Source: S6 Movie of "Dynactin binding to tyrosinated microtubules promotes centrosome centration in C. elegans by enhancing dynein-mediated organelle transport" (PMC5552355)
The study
The authors edit the genome of C. elegans to alter the microtubule-binding region of p150 (gene dnc-1), the largest subunit of dynactin, which activates the motor dynein. They ask what this region does in the one-cell embryo.

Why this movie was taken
It compares four genotypes, labelled in the frames: wild type (top left), G45R (top right), F26L (bottom left) and G45R+Δexons4-5 (bottom right). F26L and G45R are point mutations in the CAP-Gly domain, matching human disease mutations; Δexons4-5 also removes the adjacent basic patch. Embryos express GFP::histone H2B (chromosomes, pronuclei) and GFP::γ-tubulin (centrosomes), both shown in the same grey channel. Anterior is left. Per the methods, such sequences are maximum projections of 7 planes 1 µm apart, filmed from pronuclear migration towards the onset of cytokinesis. One frame every 10 s, 57 frames, played at 6 frames per second; no clock is printed. Scale bar 10 µm.

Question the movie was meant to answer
Do the position, movement and orientation of the pronuclei, centrosomes and chromosomes differ between these genotypes, and if so when?

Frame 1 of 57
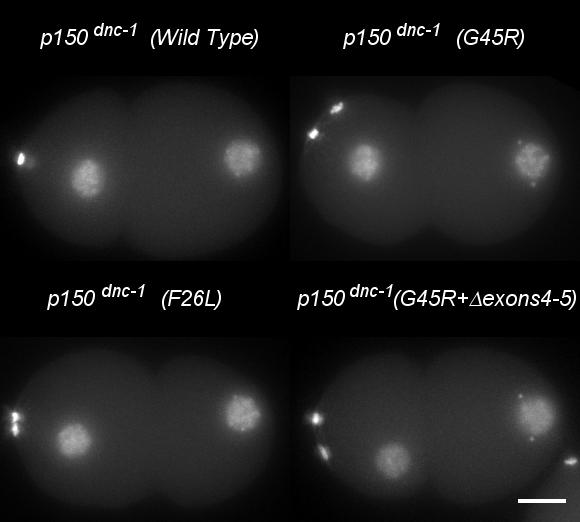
Each panel shows a one-cell C. elegans embryo in which the egg and sperm genomes still sit in separate pronuclei. The sperm brings the centrioles, so the two centrosomes start beside the male pronucleus at the posterior. In normal embryos, their microtubules reach the female pronucleus, and dynein on its envelope carries it toward the centrosomes. Dynein pulling on microtubules from the cytoplasm and cortex then helps centre the joined pronuclei and turn the centrosome pair onto the long axis before the spindle forms. Dynactin supports dynein in this work, and the mutations test whether p150's own grip on microtubules matters for it.

All four embryos are at early pronuclear migration: the pronuclei lie 31–35 µm apart, and the pseudocleavage furrow still indents the cortex between them. Mottled histone, smoothest in the double mutant, shows chromatin beginning to condense, as in prophase. Small γ-tubulin foci flank the male pronucleus on opposite sides in G45R and the double mutant, so centrosomes have separated there; they are hard to resolve in wild type and F26L. The brightest anterior spots are polar-body chromatin. The female pronucleus lies off-axis in the double mutant, but this may simply reflect where meiosis ended. No genotype difference can be judged yet.

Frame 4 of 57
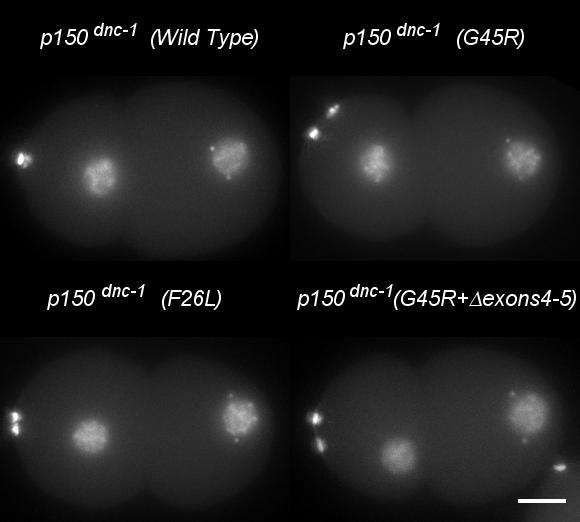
Both pronuclei are now moving inward in all four embryos, so the early, slow part of migration runs even with p150's microtubule-binding region altered. In 30 s the female pronucleus advances about 2.5 µm in wild type and G45R and about 3 µm in F26L, but only about 1.5 µm in the double mutant. The male pronucleus leaves the posterior cortex by 1.5–2.5 µm, though it barely advances in F26L. With the pronuclei still nearly 30 µm apart, few microtubules probably reach the female pronucleus. Cortex-driven cytoplasmic flow may contribute to its drift, while microtubules growing from the centrosomes probably help move the male.

Paired γ-tubulin foci can now be made out beside the male pronucleus in wild type and F26L too, so centrosomes have separated in every genotype. The double mutant's smoother chromatin suggests it may be slightly earlier in prophase, so its slower advance could reflect timing rather than weaker dynein.

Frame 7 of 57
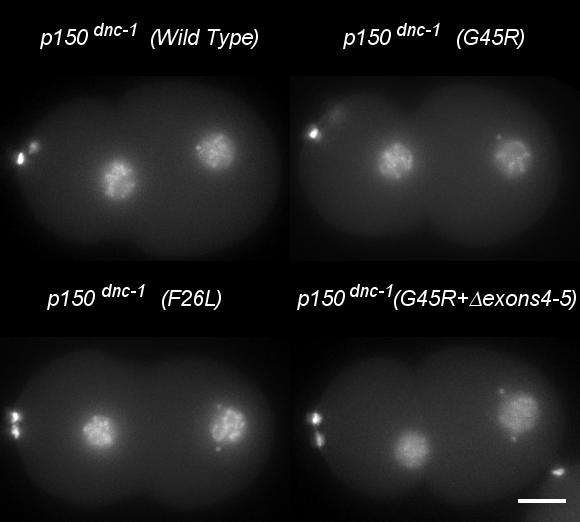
The female pronucleus is starting to speed up in wild type and G45R, as expected once centrosomal microtubules come within reach of dynein on its envelope. It covers about 4 µm in 30 s in both, most of it in the last 20 s, against roughly 3 µm in the double mutant and 2 µm in F26L. Capture itself cannot be seen because microtubules are unlabelled. The lag in F26L is not yet proof of weaker dynein: its pronuclei remain farthest apart, near 27 µm, against about 21 µm in wild type and 23–24 µm in the other two. The double mutant has in fact quickened since the last interval.

The male pronucleus also keeps moving inward, by 2–3 µm in every genotype, now including F26L. Its centrosomes travel with it, one leading on the anterior side in wild type, while the pair lies across the embryo in F26L and the double mutant. The pseudocleavage furrow relaxes in F26L, and the double mutant's chromatin remains smoothest, so the embryos are not perfectly matched in stage.

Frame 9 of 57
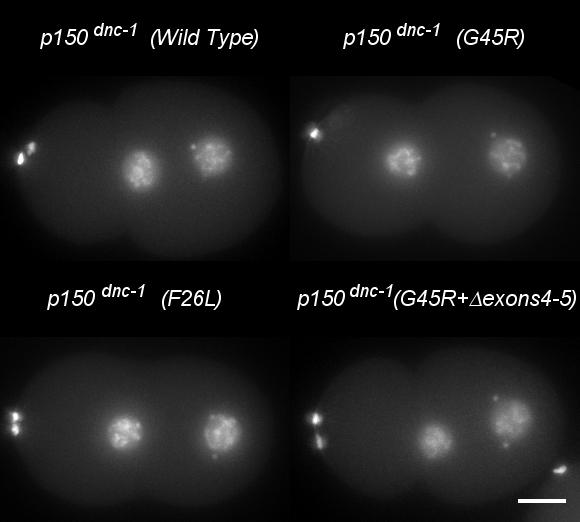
The female pronucleus is now in fast migration in three embryos, at a speed that fits dynein on its envelope walking along microtubules toward the centrosomes. In 20 s it covers about 5 µm in wild type, F26L and the double mutant (roughly 15 µm/min), speeding up in wild type and the double mutant. In both, its path also bends off a straight posterior course toward the male pronucleus and its centrosomes, which supports pulling along astral microtubules over general cytoplasmic drift.

F26L's earlier lag therefore now looks mostly like later onset, not an inability to move fast. G45R instead falls back to its early drift speed: its female pronucleus advances under 2 µm, leaving a gap of about 21–22 µm, against 15–17 µm in wild type and the double mutant. Its microtubule capture may have been brief and lost, or its fast run may simply not have begun. Because the double mutant carries G45R yet moves fast, a general loss of force is the less likely reading.

The male pronucleus moves only 1–2 µm in each embryo, with its centrosomes alongside.

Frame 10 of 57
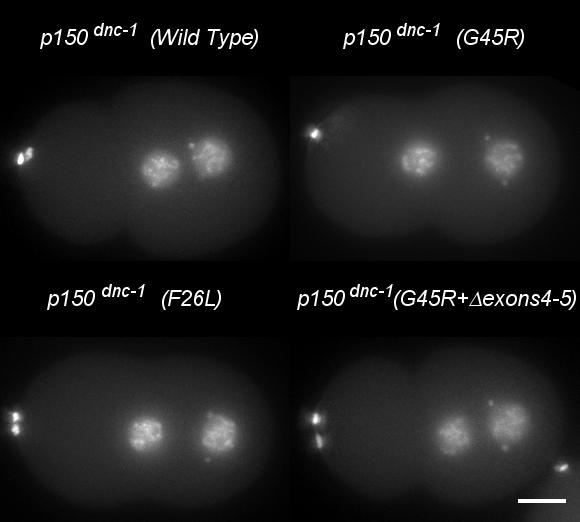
All four female pronuclei are now in fast migration, so the rapid inward run does not require intact microtubule binding by p150. In 10 s the female pronucleus advances 4–4.5 µm in wild type, F26L and the double mutant and 3–3.5 µm in G45R, or roughly 18–27 µm/min. G45R's speeding up fits microtubules being engaged late or unstably in that embryo, rather than lasting loss of force. Centre-to-centre gaps are now 10–11 µm in wild type, 12 in the double mutant, 15 in F26L and 17–18 in G45R; wild type and the double mutant are close to meeting.

The male pronucleus moves about 1 µm or less in each embryo. In G45R and F26L, a visible centrosome shifts anteriorly by over 1 µm, slightly ahead of it. Dynein on the female envelope may be tugging the centrosomes forward as it walks toward them, though cytoplasmic pulling would look similar.

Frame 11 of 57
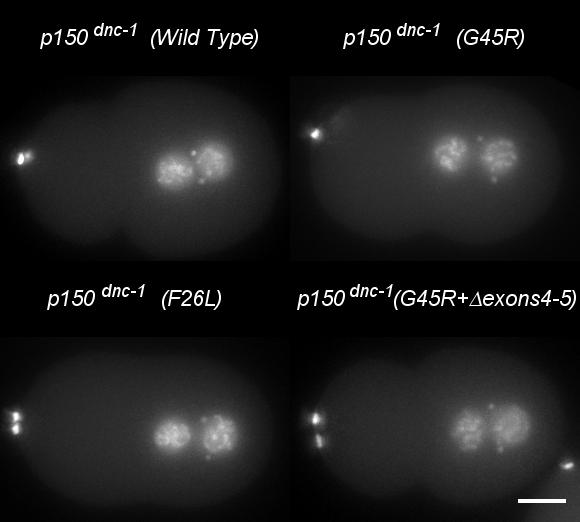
The female pronuclei are covering the last stretch to the male pronucleus, and the mutants that lagged are catching up. In 10 s the female pronucleus advances about 6.5 µm in G45R and 5.5 µm in F26L, against 3–4 µm in wild type and the double mutant. G45R's burst, near 40 µm/min, fits dynein on the envelope engaging many more microtubules close to the centrosomes, and confirms that its earlier slowness was temporary. Wild type and the double mutant are probably slower because little distance remains: wild-type pronuclei nearly touch at 8–8.5 µm between centres, with about 9 µm in the double mutant and F26L and 9–10 in G45R.

Paired centrosomes now sit toward the side of the male pronucleus facing the female in all four embryos. In G45R both shift anteriorly by 1.5–2.3 µm while the male pronucleus moves only about 1.2 µm. This fits the idea that the approaching female pronucleus tugs on them; in other C. elegans embryos the female pronucleus and the male's asters pull on each other during this fast phase (PMC5838244).

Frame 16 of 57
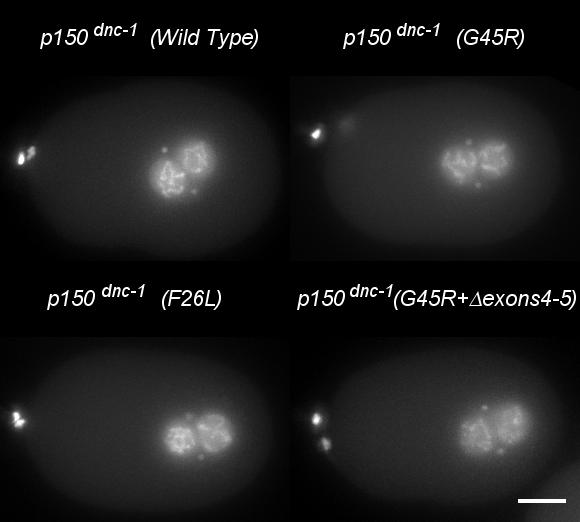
The female pronucleus has finished its run and met the male in all four embryos, so dynein-driven migration and meeting succeed without p150's normal microtubule binding. All four pairs come into contact at nearly the same time, early in this interval. Pronuclear centres settle about 7 µm apart, and the centrosomes flank the junction between them. Condensing chromatin forms distinct threads, least clearly in the double mutant, and the pseudocleavage furrow has relaxed everywhere.

The next task, centring and rotation, has started most clearly in wild type. Its male pronucleus shifts anteriorly by about 3.5 µm, roughly half of that in the last 10 s, and its centrosome axis tilts from roughly 75° to 55° off the long axis. The male moves only about 1 µm or less in the mutants, and the axis turns 10–15° in F26L and the double mutant and not clearly in G45R. G45R's centrosomes do drift anteriorly along the junction, by over 2 µm.

Because the pronuclei meet together in time, late meeting cannot explain the mutants' slow start. The double mutant's pronuclei stay almost still, which may hint at weaker centring force, though its less condensed chromatin leaves cell-cycle timing possible.

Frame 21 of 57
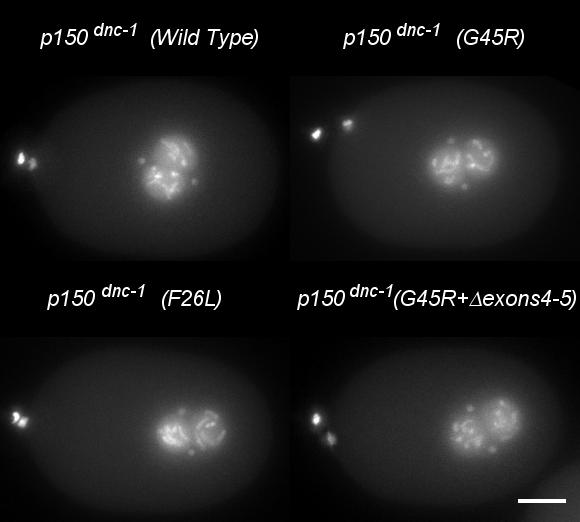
The joined pronuclei are centring in all four embryos, but only wild type is also turning its centrosome pair strongly. Over 50 s, the wild-type centrosome axis swings steadily from about 55° to 20° off the long axis. The male pronucleus is carried around the female, and the midpoint between the centrosomes moves about 2.3 µm anteriorly. Dynein pulling unequally on the two asters probably supplies this torque.

G45R's centrosome midpoint advances even further, about 3.3 µm, yet its axis stays near 75°. F26L moves about 1.7 µm without clear rotation, and the double mutant moves about 2.4 µm and turns only about 10°. The mutants can therefore still generate centring force, which weakens my earlier suspicion from the double mutant's stillness. That embryo and F26L nevertheless remain about 7 µm posterior of the cell centre, against 2–3 µm in the other two.

Distinct chromatin threads now appear in the double mutant too, while both pronuclei keep separate outlines everywhere. Rotation may still only be delayed in the mutants.

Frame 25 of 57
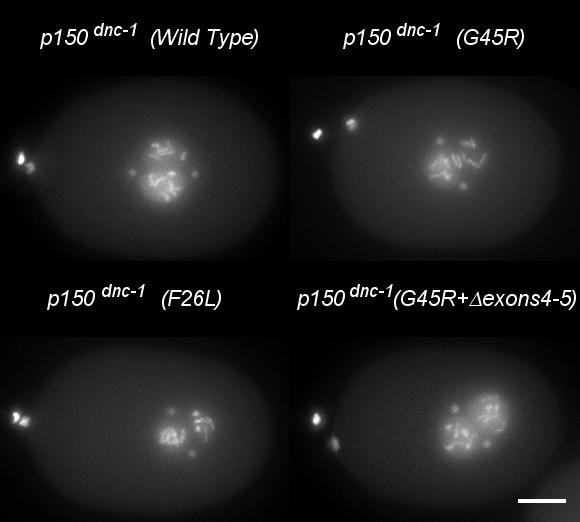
Wild type has aligned its centrosome pair before mitosis begins, whereas G45R and F26L are entering mitosis with theirs still crosswise. The wild-type axis turns from about 20° to nearly parallel with the long axis, with its midpoint 1–2 µm from the cell centre.

The diffuse histone haze drains from the male pronucleus in wild type, G45R and F26L, leaving separate chromosomes. The nuclear envelope is probably becoming permeable there, releasing unbound histone. The female pronucleus keeps its haze longer, though it too is fading in F26L. The double mutant retains haze in both, so it is probably earlier in the cell cycle.

All three mutants now turn slowly, by 10–15°, reaching about 62° in G45R, 64° in F26L and 48° in the double mutant. G45R and F26L are, if anything, slightly ahead of wild type in envelope breakdown, so slow mitotic timing cannot explain their lag; weaker dynein torque is plausible. Centring is separable: G45R is almost central, while F26L remains 6–7 µm posterior and the double mutant 5–6 µm.

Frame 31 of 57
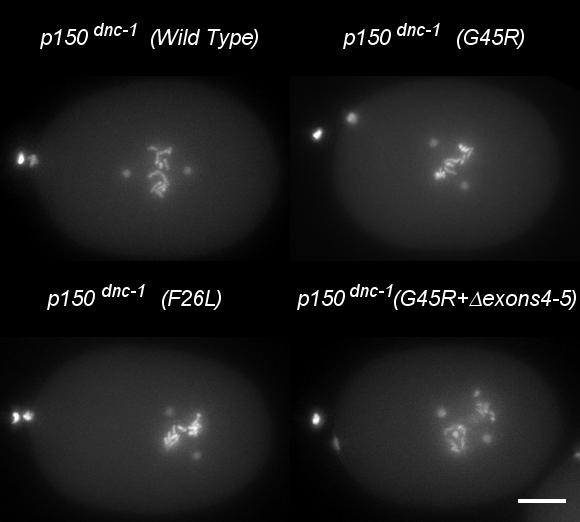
All four embryos have now entered mitosis, and the spindle takes the direction its centrosomes held, so the mutants begin it tilted. The haze clears from the wild-type female pronucleus within about 30 s, and later from both pronuclei of the double mutant, fitting its less condensed chromatin earlier. Microtubules, unlabelled here, can then probably reach the chromosomes. In wild type, G45R and F26L both parental sets gather into a narrowing band across the centrosome axis, an early metaphase plate; in the double mutant they remain two clusters.

Wild type holds its alignment and shifts about 1.3 µm anteriorly, to the cell centre. G45R turns only from about 62° to 54°, and F26L from 64° to 58° with no further centring, still 6–7 µm posterior. The double mutant turns from 48° to 30° and advances about 1.4 µm, its later mitotic entry perhaps allowing more time. Rotation is therefore slowed rather than abolished; the milder tilt in the double mutant gives no sign that losing the basic patch worsens it.

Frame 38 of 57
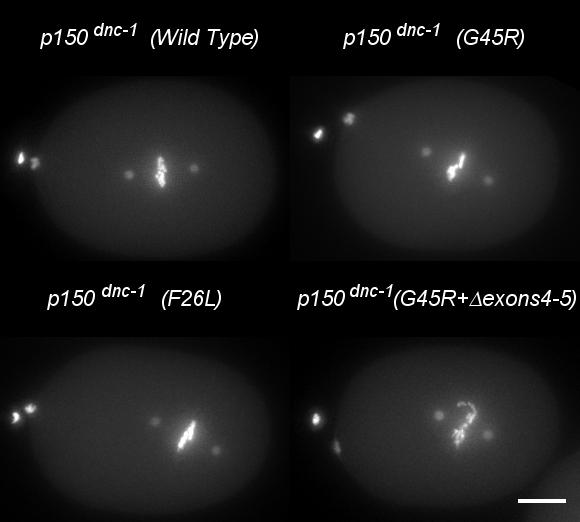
The mutants are now correcting their tilt during mitosis rather than before it. Over 70 s the spindle axis swings from about 54° to 24° in G45R and from 58° to 25° in F26L, faster than either turned earlier. Both spindles lengthen from about 11 to 14 µm as they turn, and each chromosome plate tightens and rotates to stay across the axis. Cortical dynein pulling on astral microtubules probably drives this; in an elongated cell, a lengthening spindle may also be guided toward the long axis. Altered p150 thus delays alignment without preventing it.

Wild type stays within about 6° of the axis with a compact metaphase plate, and its spindle shifts about 1 µm posteriorly, perhaps the first sign of asymmetric positioning. G45R shifts nearly 2 µm from near the centre, while F26L remains over 7 µm posterior of it.

The double mutant turns only from 30° to 22°, early in this interval, without lengthening. Its parental chromosome sets are just joining in a loose curve, the stage wild type reached about a minute earlier, although its envelope breakdown lagged by only about 30 s. Chromosome gathering therefore seems slow in this embryo, not merely late; weak dynein-dependent microtubule capture at chromosomes and the wide starting gap between the two sets are both possible causes.

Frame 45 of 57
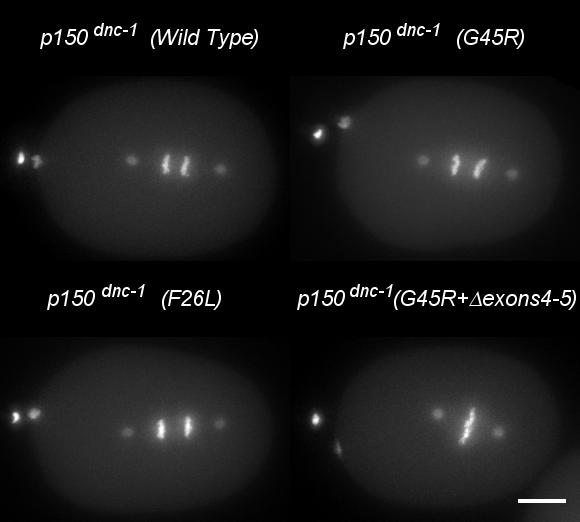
The spindles have rescued their alignment just in time for chromosome segregation: F26L and G45R come within about 5–8° of the long axis as sister chromatids part. F26L enters anaphase first, then G45R, then wild type about 30 s after F26L, so slow mitosis does not explain the mutants' earlier tilt.

Wild type's spindle lengthens from 13.5 to 18.5 µm, mainly because its posterior centrosome advances about 5.5 µm while the anterior one keeps its place along the axis. The posterior centrosome also swings sideways, about 7 µm in 10 s and most of the way back, against 3 µm or less per step for the anterior one; stronger posterior cortical dynein probably pulls it. G45R elongates and shifts posteriorly similarly, with gentler rocking so far.

F26L elongates mostly anteriorly, its midpoint moving from 7.5 to 5 µm posterior of the cell centre, so late movement partly corrects its failed centring. Its spindle also rocks mildly.

The double mutant gathers its last straggling chromosomes into a straight metaphase plate about midway through this interval. Its spindle lengthens from 11 to 13 µm but is still tilted about 17°.

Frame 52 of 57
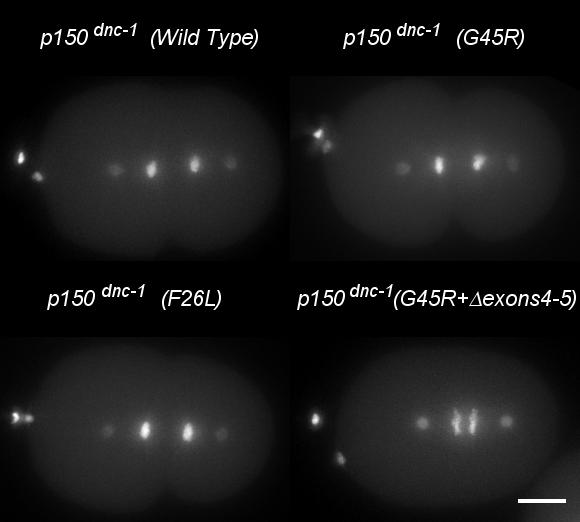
Anaphase is finishing in wild type, G45R and F26L as cytokinesis starts, and the double mutant completes its alignment before segregating. Its spindle turns from about 17° to within 3° of the long axis, then sister chromatids part about 60 s later than in wild type. All four embryos have therefore corrected any tilt by early anaphase.

The clearest remaining difference is rocking. The wild-type spindle swings repeatedly, reaching nearly 20° one way and 10° the other, with both poles crossing about 5–6 µm in one 10 s step. G45R makes one swing of about 18°, then quiets; F26L hardly rocks, and the double mutant does not yet. Yet G45R and F26L spindles elongate to 23–24 µm like wild type, so weakened p150 binding may dampen oscillatory dynein pulling more than elongation. Each genotype is one embryo here, filmed too coarsely to catch every peak.

Furrows appear over the spindle midzone, slightly posterior of cell centre, first in G45R. The γ-tubulin foci dim in these three, probably as pericentriolar material disassembles.

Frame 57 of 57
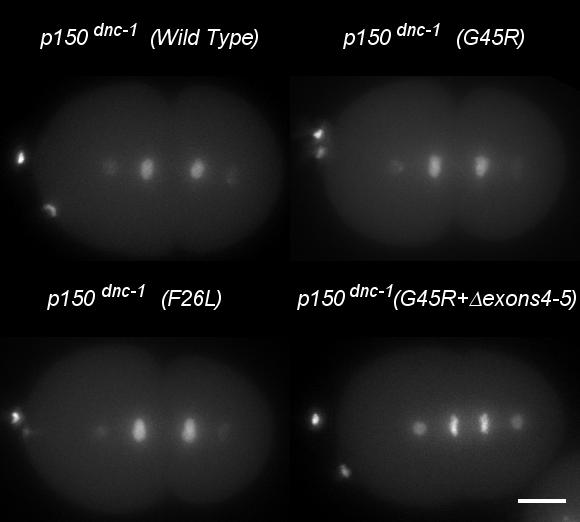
Wild type, G45R and F26L are leaving mitosis: their chromosome masses move to about 10 µm apart, swell and smooth, probably decondensing as nuclei re-form. γ-Tubulin fades further, and the furrow, now visible in all three, sits slightly posterior of cell centre, fitting a larger anterior daughter.

The double mutant, still in anaphase, lengthens its spindle from about 17.5 to 20 µm while its chromatid sets separate from 3 to 6.5 µm. It now rocks too, tilting about 7° one way, then 4–5° alternately in successive 10 s steps. Cortical dynein can therefore still drive oscillation with altered p150, but more gently than wild type's earlier 10–20° swings, so rocking looks dampened rather than lost; coarse sampling may miss peaks.

Across these single embryos, altered p150 spares pronuclear meeting and segregation but delays rotation (and centring in F26L and the double mutant), with spindle alignment recovered by anaphase. Removing the basic patch adds no visible worsening of rotation, though chromosome gathering was slowest in that embryo.

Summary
The one-cell embryo joins its parental genomes by dynein-driven transport. It then centres and turns the centrosomes so that the spindle lies along the anterior–posterior axis. From 0 s the female pronucleus drifts slowly, then runs at about 18–27 µm/min or more by 90–100 s, probably carried by dynein on its envelope. All four pairs meet by about 110 s.

Wild type then turns its centrosome pair from about 55° to 20° off-axis by 200 s and to nearly parallel by 240 s, close to the cell centre. The mutants turn slowly: at 240 s G45R and F26L enter mitosis at over 60°, and the double mutant, still in prophase, is at 48°. Their spindles align later: G45R and F26L reach about 25° at 370 s and come within about 8° at 400–410 s, as chromatids part; the double mutant aligns by about 490 s. All four segregate chromosomes along the long axis. By 560 s three embryos are in cytokinesis and the double mutant is still in anaphase.

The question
The genotypes do differ, mainly between pronuclear meeting and anaphase. Migration shows small, inconsistent differences: F26L and G45R begin or sustain their fast run later, but all meet by frame 12. The clearest defect is delayed rotation (frames 16–38), present in all three mutants. Centring fails in F26L and lags in the double mutant, but G45R centres almost normally. Alignment recovers by frames 42–50, and the double mutant's rotation looks no worse than G45R's. Anaphase rocking is gentler in the mutants; wild-type, G45R and F26L embryos filmed every 2 s in a companion movie agree, with repeated swings of up to 20–25° in wild type and at most about 14°, soon dying, in the two mutants.

The movie answers partly: the timing of rotation is clear, and a control embryo in another movie of the study also aligns by envelope breakdown, but one embryo per genotype, imperfectly staged, cannot establish penetrance or rank the alleles.

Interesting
1. Centring and rotation come apart. G45R moves its centrosomes to the centre while they stay at about 75° (frame 21). Net pull and torque may need different amounts or sites of dynein activity, for example cytoplasmic versus cortical. Moderately sure; test by measuring both in many embryos, with cortical force generators (GPR-1/2 or LIN-5) depleted.

2. Mitosis rescues orientation. G45R and F26L spindles turn fastest as they lengthen (frames 31–40), and F26L's off-centre spindle later elongates mainly anteriorly (frames 41–45). Rising cortical pulling or guidance by cell shape could explain this. The rescue is clear, its cause unsure; test with partial GPR-1/2 depletion, laser cutting of astral microtubules, or embryos compressed to a rounder outline.

3. The double mutant met its pronuclei with wild type, lost its nuclear haze about 30 s later, and entered anaphase about 60 s later, after gathering its chromosomes slowly (frames 31–42). Late staging, suggested by its smoother early chromatin, therefore accounts for only part of the delay; slower congression probably accounts for the rest. Moderately supported, from one embryo; test by timing envelope breakdown to a straight plate and to anaphase in many embryos, with and without the spindle checkpoint.

